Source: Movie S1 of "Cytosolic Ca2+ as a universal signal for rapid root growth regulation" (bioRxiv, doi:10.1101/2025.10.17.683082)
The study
The authors use live imaging, microfluidics and optogenetics in Arabidopsis seedling roots to ask how fast cellular responses to the hormone auxin (IAA) and other stimuli relate to each other and to root growth.

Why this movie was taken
It is the full recording behind stills in the first figure, which examines the timing of early auxin responses. A roughly 4-day-old seedling root (Col-0 background) expresses the cytosolic calcium sensor R-GECO (magenta, brighter when calcium rises). The pH dye HPTS is in the medium around the root (cyan, 470 nm signal, brighter when more alkaline). 100 nM IAA in liquid medium is added directly, in under 1 s, at t=0. The related figure covers the transition and elongation zones; which end of the frame is which is not labelled. Confocal, 20x water objective; frames in such recordings were aligned by registration. Single merged panel; the printed clock, apparently min:s, reads 05:00 in the last frame. No scale bar is visible in the frames supplied.

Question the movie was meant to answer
Do cytosolic calcium and the pH outside the root change after IAA is added, and if so when and where along the root?

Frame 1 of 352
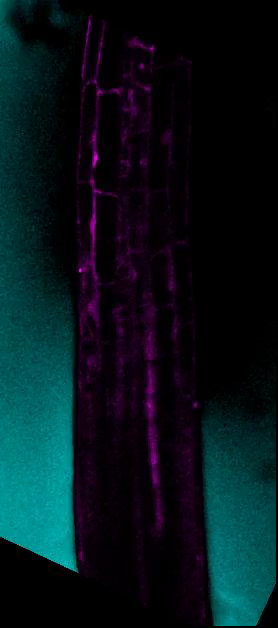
This is a growing Arabidopsis root, where cells leaving the meristem pass through the transition zone and then elongate rapidly as their vacuoles expand. From other work, plasma-membrane H⁺-ATPases acidify and loosen the walls of elongating cells, while the transition zone surface is typically more alkaline. Auxin added from outside enters largely through the H⁺-coupled importer AUX1, and intracellular perception, linked to AFB1, triggers rapid calcium entry, H⁺ influx, membrane depolarisation and growth inhibition. The experiment asks when and where cytosolic calcium and surface pH change after 100 nM IAA.

The root appears to be at rest, presumably before IAA. R-GECO is dim in most cells, so cytosolic calcium is probably low; brighter strips may reflect thicker cytoplasm or expression rather than calcium. At one end, long cells hold thin cytoplasm pressed against walls and cross-walls by large vacuoles, which marks them as elongating. HPTS is nearly dark beside them and brightens away from the root on one flank, consistent with proton export. Beside the other end, HPTS is bright up to the surface and R-GECO is more diffuse, so that end is probably the transition zone, toward the tip. Uneven dye or illumination could add to the darkness, so the coming change matters more than absolute brightness.

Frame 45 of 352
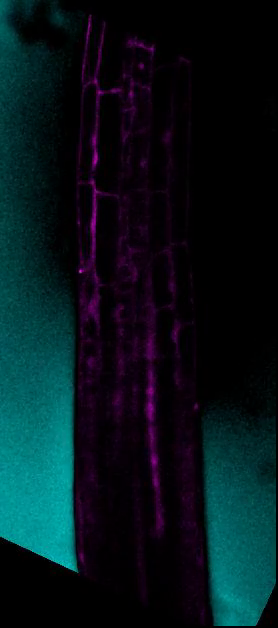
The root holds a steady state, with no calcium rise or pH shift of the kind expected from IAA. No clock is readable here, so this stretch is probably still before the addition.

The surface pH pattern keeps its shape: HPTS stays nearly dark beside the elongating cells and bright against the presumed transition zone. Protons and small buffers diffuse over such distances quickly, so the persistent dark zone suggests continuous proton export, presumably by plasma-membrane H⁺-ATPases, rather than a leftover pocket of acid. The boundary sits where cells become shorter, which supports the earlier orientation.

R-GECO shows no spreading wave or synchronous rise. The cytoplasmic strip in one outer file dims a little, while the peripheral cytoplasm of a cell on the opposite flank becomes clearer. Opposite, local changes like these fit cytoplasmic streaming or a slight focus drift better than calcium entry. The interval therefore serves as a baseline for both sensors.

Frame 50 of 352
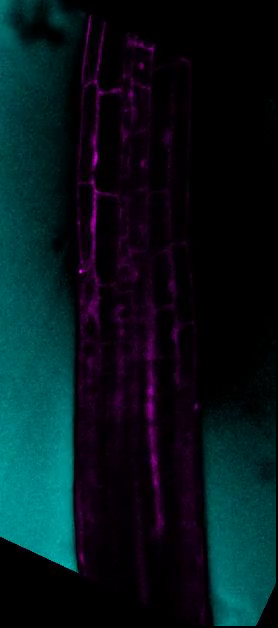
The root cells show no calcium response yet, but the medium around them has begun to shift. On one flank, the HPTS gradient holds almost to the end of the interval and then flattens in the last frame or so. The medium beside the elongating cells brightens and the acidic zone narrows to a sharper band against the epidermis, while HPTS dims slightly beside the presumed transition zone. The opposite flank barely changes.

Brightening on one side with dimming farther along suggests that liquid movement is redistributing protons and dye, rather than epidermal cells taking up H⁺, which should alkalinise the surface itself. The likely cause is the IAA being added: if frames are about one second apart, the 05:00 endpoint puts t=0 close to here. The dark band that remains at the surface fits continuing proton export through a thin layer of unmixed medium.

R-GECO keeps its pattern, so this disturbance alone triggers no visible calcium rise so far.

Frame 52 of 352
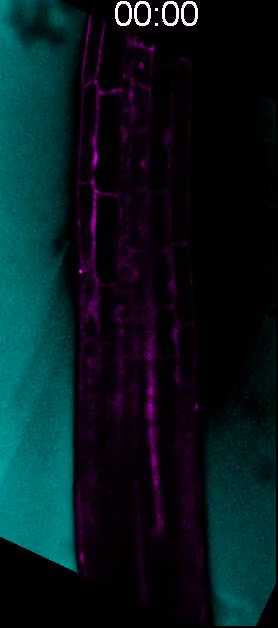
The root is now receiving IAA, and the incoming liquid sweeps away part of the pH pattern its cells had built up on both flanks. The clock reads 00:00, and 300 remaining frames to 05:00 give about one frame per second, confirming that the earlier medium shift belonged to the addition. On the flank that responded first, HPTS keeps brightening beside the elongating cells while it dims beside the transition zone, so the medium evens out along the root, and oblique streaks cross it. On the opposite flank, HPTS beside the transition zone falls to a little over half its earlier level, while the medium along the elongating cells stays acidic except for a faint streak farther out. Opposite changes in the two zones, with streaks reaching well away from the epidermis, point to liquid movement rather than proton uptake; mixing, and probably auxin delivery, is uneven.

A thin dark band still hugs the epidermis, probably an unstirred layer fed by continuing H⁺ export. IAA should diffuse across such a layer within seconds.

R-GECO stays unchanged in every file, so neither the flow nor the first contact with auxin has visibly raised calcium. This is the reference point for timing the response.

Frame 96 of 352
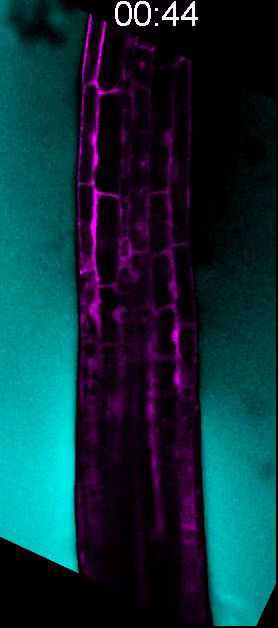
The outer root cells now respond to IAA with a calcium rise and surface alkalinisation. R-GECO starts to climb at about 6 s in the outer files of the presumed transition zone and peaks at about 22 s on the flank where mixing began and 25 s on the other, at roughly 4 to 4.5 times its resting level, then loses more than half of that rise by 44 s. The rise travels shootward: it is half complete at 11–17 s in the transition zone but only at 19–35 s in the most shootward elongating cells, whose thin peripheral cytoplasm stays raised. The bright inner strip is still nearly flat, arguing against a global focus or illumination change.

HPTS beside the transition zone recovers from the flow within seconds and, by about 11–14 s, forms a steeper surface-high gradient than before the addition, peaking at 30–40 s. This fits H⁺ uptake by these cells, probably auxin-triggered influx plus AUX1 cotransport; root hair cells also switch from net H⁺ efflux to influx on IAA (PMC5862985). Because the flow masks the start of the pH change, it cannot be ordered against calcium.

Beside the elongating cells on the first flank, the acid layer partly rebuilds by about 13 s, suggesting that export continues, then HPTS rises steadily from about 15–20 s. The opposite flank stays acidic beside them to 44 s.

The thin dark surface band persists beside the brightest HPTS, so it is probably partly dye-excluding wall, not just the acidic unstirred layer I proposed.

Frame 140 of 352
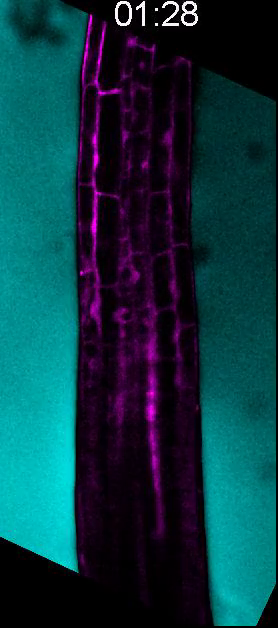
The calcium response now reaches the inner files while surface alkalinisation spreads shootward. In the presumed transition zone, R-GECO keeps fading in the outer files, and on the more acidic flank the outer file at the start of elongation dims too. The bright inner strip, nearly flat until now, climbs from about 50 s to about 1.8 times its resting level at 75–80 s. Along the inner files the rise is staggered: those beside the early elongating cells were already half-way up at about 25–35 s, the strip in the transition zone follows at about 58–70 s, later toward the tip, and more shootward inner cells also lag. IAA arriving through the outer tissues, or a calcium signal relayed inward and then along the inner tissue, could explain this. In other work, a calcium wave from an IAA-injected root hair crossed the root within two minutes and ran tipward in the stele (PMC5862985). A tilted optical section could contribute.

Beside the elongating cells on the acidic flank, HPTS leaves its floor first near the transition zone and later shootward, reaching the most shootward cells after about 50 s. By 88 s the medium there is even from the epidermis outward, so net H⁺ export no longer shows; reduced pumping, H⁺ uptake, or alkaline medium spreading from the transition zone could each do this. The opposite flank brightens further. Beside the transition zone, HPTS is past its peak but still highest at the surface.

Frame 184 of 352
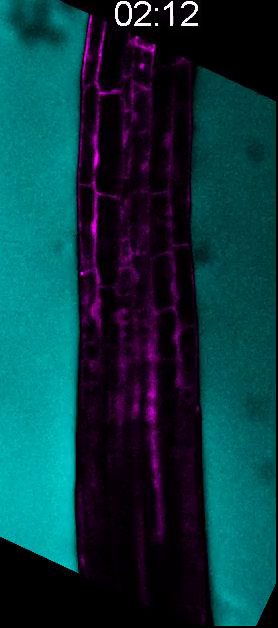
The root is moving from a rapid onset into a sustained phase, in which calcium signals weaken while the surface of the elongating cells turns from acid to alkaline relative to the medium. On the flank that had been more acidic, HPTS continues to rise beside the most shootward cells, by almost half from 88 to 132 s. The gradient across the medium also reverses: even at 88 s, it is about 10% brighter beside the epidermis than farther out by 110–132 s. These cells no longer maintain their acid layer, so H⁺ uptake probably exceeds pump-driven export, although alkaline medium spreading along the surface from the transition zone could add to it.

Beside the transition zone, HPTS dims on both flanks and its lengthwise gradient flattens, but it remains highest at the surface. Net H⁺ uptake there has probably slowed since its initial burst without stopping, with diffusion and mixing spreading the alkaline medium.

R-GECO declines in the inner strip and in the peripheral cytoplasm of the elongating cells, and the outer transition zone approaches its resting level, although one inner file beside the strip stays bright. No new calcium wave accompanies the pH change, suggesting that alkalinisation persists without sustained peak calcium.

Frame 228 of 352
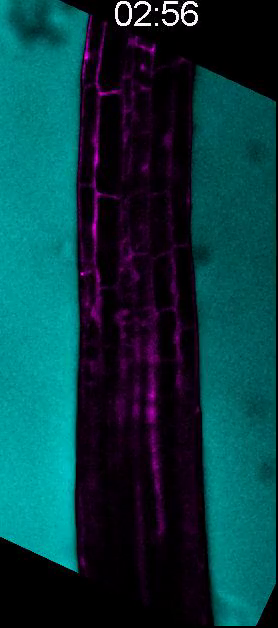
The root stays in the sustained phase: calcium keeps relaxing while the surface of the elongating cells remains alkalinised. The outer transition-zone cells are back at their resting R-GECO level by about 2:56, while the peripheral cytoplasm of the elongating cells still sits about 40–60% above rest and is falling, and the inner strip fades with it; there is no second wave. Calcium export by pumps and exchangers probably now exceeds influx, although slow bleaching of the sensor could add to such a broad decline.

On the formerly acidic flank, HPTS still creeps upward beside the most shootward cells, but more slowly than before, and their acid layer does not return. On the opposite flank, the brighter zone beside the transition zone dims slightly while the medium beside early elongating cells brightens a little, so the two become more alike. Beside the transition zone on both flanks, HPTS is still clearly higher at the epidermis than farther out. That gradient would decay by diffusion, so net H⁺ uptake there has probably slowed rather than stopped. Beside the elongating cells the surface excess is only a few percent, so there these frames cannot separate weak uptake from reduced H⁺ export.

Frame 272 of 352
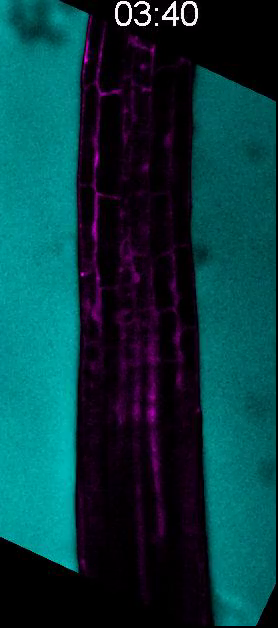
The root holds the sustained phase, and the pH pattern changes only slowly. On the flank with the dimmer medium, HPTS rises by several percent beside the junction of the presumed transition and elongation zones and beside the more shootward cells, near the epidermis and farther out alike, while the transition zone itself hardly changes. Near that junction the medium stays about 10% brighter at the epidermis than farther out. A gradient highest at the root needs a source there, so these cells probably keep taking up net H⁺, perhaps through auxin-triggered influx outpacing the pumps, although alkaline medium drifting shootward could contribute. On the opposite flank, HPTS drifts slightly down beside the transition zone and is nearly constant beside the elongating cells. The most shootward cells do not rebuild their acid layer on either flank.

R-GECO shows no second wave. The outer transition zone remains at its resting level, and the peripheral cytoplasm of the most shootward cells roughly halves its remaining excess, from about 57% to 28% above rest, so calcium is still relaxing, last where it rose late. Cytoplasm around the early elongating inner cells changes shape without a spreading rise, which fits streaming. Surface alkalinisation therefore persists without a new visible calcium rise.

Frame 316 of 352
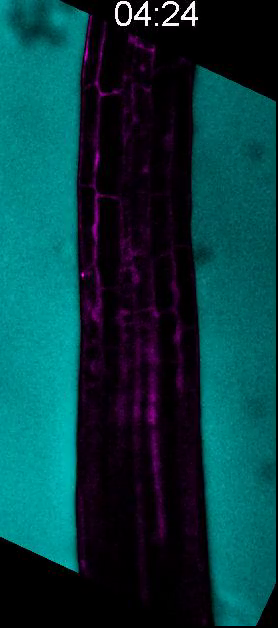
A small spot on the root surface releases acid, while the transition zone around it goes on sustaining an alkaline surface. On the dimmer flank, a tiny R-GECO-bright body sitting on the epidermis of the presumed transition zone, present since the start, loses its fluorescence between about 3:42 and 3:48. HPTS beside it falls by about a fifth over the same seconds, most steeply at the spot and less with distance along and away from the root. The likely cause is a surface cell or cell remnant, perhaps of the root cap, rupturing and spilling acidic vacuolar sap, though nothing here labels it. Neighbouring cells show no calcium wave.

The dip is erased within about 15 s, and by 4:24 HPTS at that place is about 12% higher than before it. Diffusion can clear the spill, but the higher level, still brightest at the epidermis, probably reflects continuing net H⁺ uptake; loss of a small acid source could also contribute.

The medium beside the elongating cells on this flank also creeps upward, and the opposite flank is nearly constant, so the elongating cells show no sign of resuming net H⁺ export.

R-GECO weakens a little further in the inner strip and peripheral cytoplasm, now close to resting levels almost everywhere.

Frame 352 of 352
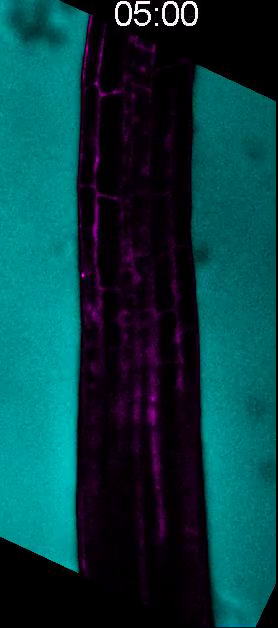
The root ends the recording in the sustained phase: the transition zone still holds an alkaline surface while calcium is back near its resting level in most cells. On both flanks, HPTS remains brightest beside the presumed transition zone and higher at the epidermis than farther out, and it rises by a few more percent from 4:24 to 5:00, slightly more on the dimmer flank. Diffusion should erode this pattern, so its persistence supports continuing net H⁺ uptake there. The elongating cells do not rebuild their steep acid layer.

R-GECO is within about a tenth of its resting level in the outer transition zone, the elongating cells of the first flank and the inner strip; some inner files and one early elongating outer file stay about 30% above it. A few cells end slightly below rest, so mild bleaching probably adds to the decline. Small reshaping of cytoplasm in inner cells fits streaming.

Across the movie, calcium and surface pH both respond within about 15 s of IAA, first in the transition zone, then shootward. Calcium relaxes almost completely, whereas alkalinisation lasts, so ongoing H⁺ flux probably does not need raised calcium. Without a mock addition here, a contribution from the liquid addition itself cannot be excluded.

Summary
Elongating root cells export H⁺, which can loosen their walls, whereas the transition zone keeps a more alkaline surface. Before IAA, this root showed that pattern: HPTS was dark beside the long vacuolated cells and bright beside the presumed transition zone, while R-GECO stayed steady. Liquid addition disturbed the medium around 00:00 without a visible calcium rise. R-GECO began to climb in the outer transition zone at about 6 s and peaked at 22–25 s; it rose progressively later shootward and reached the inner strip at 75–80 s. HPTS beside the transition zone formed a steeper surface-high gradient by about 11–14 s and peaked at 30–40 s. Elongating cells briefly rebuilt their acid layer on one flank, then lost it from about 15–20 s there and after about 50 s on the other. Calcium returned close to rest without a second wave, with mild bleaching possible. The medium stayed alkalinised to 05:00, brightest beside the transition zone. From other work, AUX1, AFB1 and the calcium channel CNGC14 control the alkaline domain, which does not reflect a lack of proton pumps (PMC10414970); this movie does not test them.

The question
Mostly answered. Both signals change after addition, starting in the presumed transition zone within about 15 s (frames 58–66). Calcium then rises shootward and inward and relaxes almost to rest (frames 66–352). Alkalinisation reaches the elongating cells from 15–20 s on the flank mixed first and after about 50 s on the other (frames 66–140); it persists, with the transition zone still most alkaline at 05:00. The movie cannot say which signal starts first, because the flow masks the start of the pH change, nor prove that IAA is the cause: there is no mock addition, mixing was uneven, and single-wavelength HPTS also reports dye redistribution. The orientation is inferred from cell shape.

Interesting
1. The inner strip reaches peak calcium about 55 s after the outer transition zone. The inner response is earliest beside the early elongating cells and later both tipward and shootward. This could reflect IAA moving inward or a relayed signal; a calcium wave crossing the root and running tipward in the stele is known from IAA injection (PMC5862985). I am confident of the delay, less of the path, because the section may be tilted. Test with fast volumetric, ratiometric calcium imaging and AUX1 restored only in outer tissues.

2. Surface alkalinisation outlasts the calcium transient. Calcium may help start H⁺ uptake without being needed to sustain it. I am sure of the persistence in this root; in the paper's other IAA recording, transition-zone HPTS later falls well back before recovering, so its time course varies. Test with calcium-channel blockers or chelators, IAA washout, and ratiometric HPTS under controlled flow.

3. On the first flank, elongating cells partly rebuilt their acid layer within about 13 s of the addition and only then lost it. Mixing alone therefore probably does not explain the loss; pumping may be reduced or outpaced by H⁺ influx. I am sure of the loss, unsure of the mechanism. Test with mock addition, fusicoccin to activate pumps, and *afb1* or *aux1* mutants.

4. At about 3:42–3:48 a small R-GECO-bright body on the transition-zone surface lost its signal as HPTS beside it briefly dropped. It was probably a rupturing surface cell spilling acid. I am confident of the coincidence, less of the cause. Test with a membrane or viability dye and higher magnification.

